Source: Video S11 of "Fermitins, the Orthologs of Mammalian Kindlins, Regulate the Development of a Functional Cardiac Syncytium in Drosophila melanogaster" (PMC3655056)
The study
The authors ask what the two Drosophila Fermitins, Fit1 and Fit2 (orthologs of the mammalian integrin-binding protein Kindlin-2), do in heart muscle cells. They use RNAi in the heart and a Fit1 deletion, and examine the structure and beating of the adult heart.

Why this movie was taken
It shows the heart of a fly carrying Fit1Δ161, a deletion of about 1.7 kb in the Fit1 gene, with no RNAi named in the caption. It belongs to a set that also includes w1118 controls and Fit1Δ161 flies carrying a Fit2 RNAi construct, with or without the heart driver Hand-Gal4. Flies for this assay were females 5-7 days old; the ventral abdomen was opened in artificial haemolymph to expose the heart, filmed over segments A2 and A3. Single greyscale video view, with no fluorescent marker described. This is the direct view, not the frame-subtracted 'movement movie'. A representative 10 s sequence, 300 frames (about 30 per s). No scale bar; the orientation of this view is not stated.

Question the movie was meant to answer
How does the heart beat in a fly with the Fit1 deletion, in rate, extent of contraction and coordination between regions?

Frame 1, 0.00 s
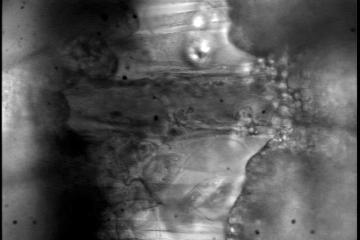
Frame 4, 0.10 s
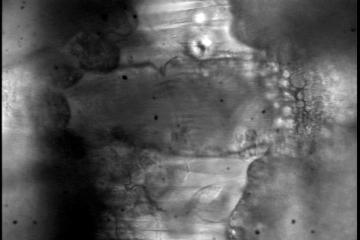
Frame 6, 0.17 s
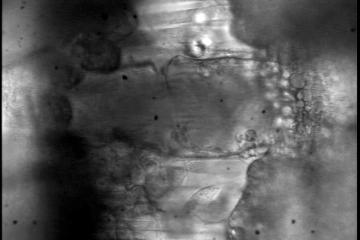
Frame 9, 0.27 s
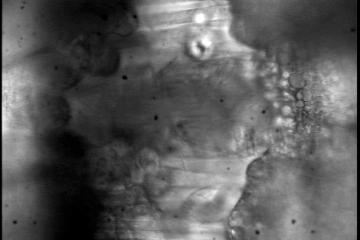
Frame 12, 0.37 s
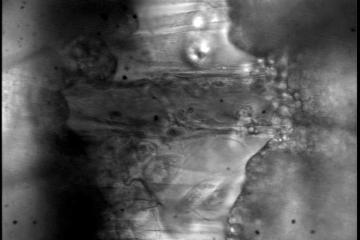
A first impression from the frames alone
The ostium appears to open twice per relaxation, with a brief closure between. The notes' frame-by-frame views show a cleft while the wall springs out, lips pressed into a V as the wall stops (0.10, 1.97, 3.44-3.48 s), then parted lips with a flap reaching inward while the wall barely moves (0.17-0.23, 2.01-2.07, 3.51-3.58 s). The sheets also show both late states: V at 3.11, 4.55, 5.69 and 7.12 s; parted at 0.17, 1.71, 4.28, 8.26 and 9.70 s. A purely passive inlet valve following one suction phase would be expected to open once. Inference: suction-driven filling, recoil closure, then a second inflow or an active or mechanical opening. The late parting is secure. The early cleft is less so, because it appears while the wall is blurred and changing depth.

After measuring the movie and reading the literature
Fly heart inlet may open twice per beat
In one fly heart, a presumed inlet slit looks open as the wall springs out, looks shut when the wall stops, and parts again about 90 ms before the next contraction, in step with a small shift of neighbouring tissue; whether fluid passes was not tested.

No test here shows fluid entering, and none could be run: these files hold no tracer and one focal plane. What follows is about appearance, in one heart.

The adult fly heart fills through slit-like ostia in diastole. In this Fit1-deletion heart the upper wall carries a notch shaped like an ostium in profile. The first reader saw it open, shut and part again, but distrusted the early opening because the wall was blurred.

Sorting 300 frames by phase across 28 relaxations gives a stroboscopic sequence. While the wall springs out, a thin bright channel lies between the lips. As the wall stops, the lips meet in a dark V. Later they part and a bright gap runs inward between two leaflet lines.

The early cleft is not simple blur: at matched wall position it is strong in relaxation and absent in contraction (3.04 versus 0.83), although contraction is not slower. Every one of 28 relaxations exceeds every one of 27 contractions. The same measure cannot prove the closure that follows: it stays at about 2 in the V, and eight early peaks are no higher. The shutting rests on the images.

The late parting is better measured. A held-out, wall-registered score separates V from parted frames (0.04 versus 0.94), and 20 of 28 beats pass both thresholds. Parting begins about 108 ms after mid-relaxation and 90 ms before contraction in 23 beats.

The parting also keeps time with a 2 px shift of tissue at the left edge: onsets differ by 1±15 ms over 22 beats. That patch was chosen after looking, and both onsets drift later through the movie, so the correlation of 0.86 overstates independent evidence. A pericardial organ separates the two states as well as the ostium does. Mechanical parting by neighbouring tissue is the likeliest cause, but is inferred. Tilting of the slit through focus by the same movement is the main rival; similar wall sharpness argues against a global refocus only.

None of four other hearts showed a clear ostium in the frames inspected, so repetition and any link to Fit1 are untested. S12 is this same heart.

The source paper does not mention ostia, and Figure 6 measures only beating. The nearest paper opened, PMC6737974, shows dye entering pre-pupal fly ostia in diastole, in step with the beat. What remains new is the shut interval and second parting within one relaxation. Wasserthal 2007 was not read. Fast multi-plane imaging with beads would decide.

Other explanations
1. Early cleft is motion blur. FOR: it appears only while the wall moves. AGAINST: thin line with dark flanks in single frames; absent in 27 of 27 equally fast contractions. About 10%.
2. Depth or rotation: the slit crosses the focal plane differently on the two strokes, or tilts with the tissue shift. FOR: one focal plane; an organ window changes as much as the ostium; the shift is synchronous. AGAINST: wall sharpness is alike in V and late frames (14 v 14; about 77-90 v 91). About 30%, the main rival.
3. One continuous opening, the V only looking shut. FOR: an inner dark leaflet line persists in the V, and ridge strength does not drop to the contraction level in V. AGAINST: the bright gap between leaflets disappears and returns in the images. About 20%, overlapping with rival 2.
4. Late leaflets lengthened but pressed shut by rising pressure. FOR: precedes contraction. AGAINST: bright gap between the dark lines, lips separate. About 15%.
5. Active opening by ostial muscle: no evidence either way. About 15%.
6. Effect of the Fit1 deletion: untestable, no control ostium. About 5%.

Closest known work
Nearest: PMC6737974 (opened, passages read): dye enters the pre-pupal Drosophila heart through ostia in diastole, in lockstep with the beat. Same: diastolic inflow by ostia. Left as new here: in one adult heart, a shut-looking interval and second parting within one relaxation, timed with a tissue shift.
PMC2672055 (opened): grasshopper microbubbles appear to enter ostia; active versus passive opening unresolved; no two-phase opening in passages read.
PMC11925464 (opened): larval fly; haemolymph enters by ostia in diastole; focus on intracardiac valves.
PMC7603477 (opened): cockroach intracardiac valves; ostia described as lateral vertical slits.
PMC10130661 (opened): review; ostia as inflow valves.
Wasserthal 2007 (adult fly ostia) appears only in reference lists; not read, so an earlier description is possible.

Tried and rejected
Unregistered scoring: noisy, since the field rebounds 1-2 px; redone after registration. First onset estimate 128±29 ms (21 beats) replaced by 108±27 ms (23 beats). Duplicate frames: none. Blur as sole cause of the early cleft: rejected by the stroke comparison. Ridge strength as a measure of early closure: rejected, it stays about 2 in the V. Regional contraction timing: no clear early wave in view. Ostium in profile in other movies: none clear.

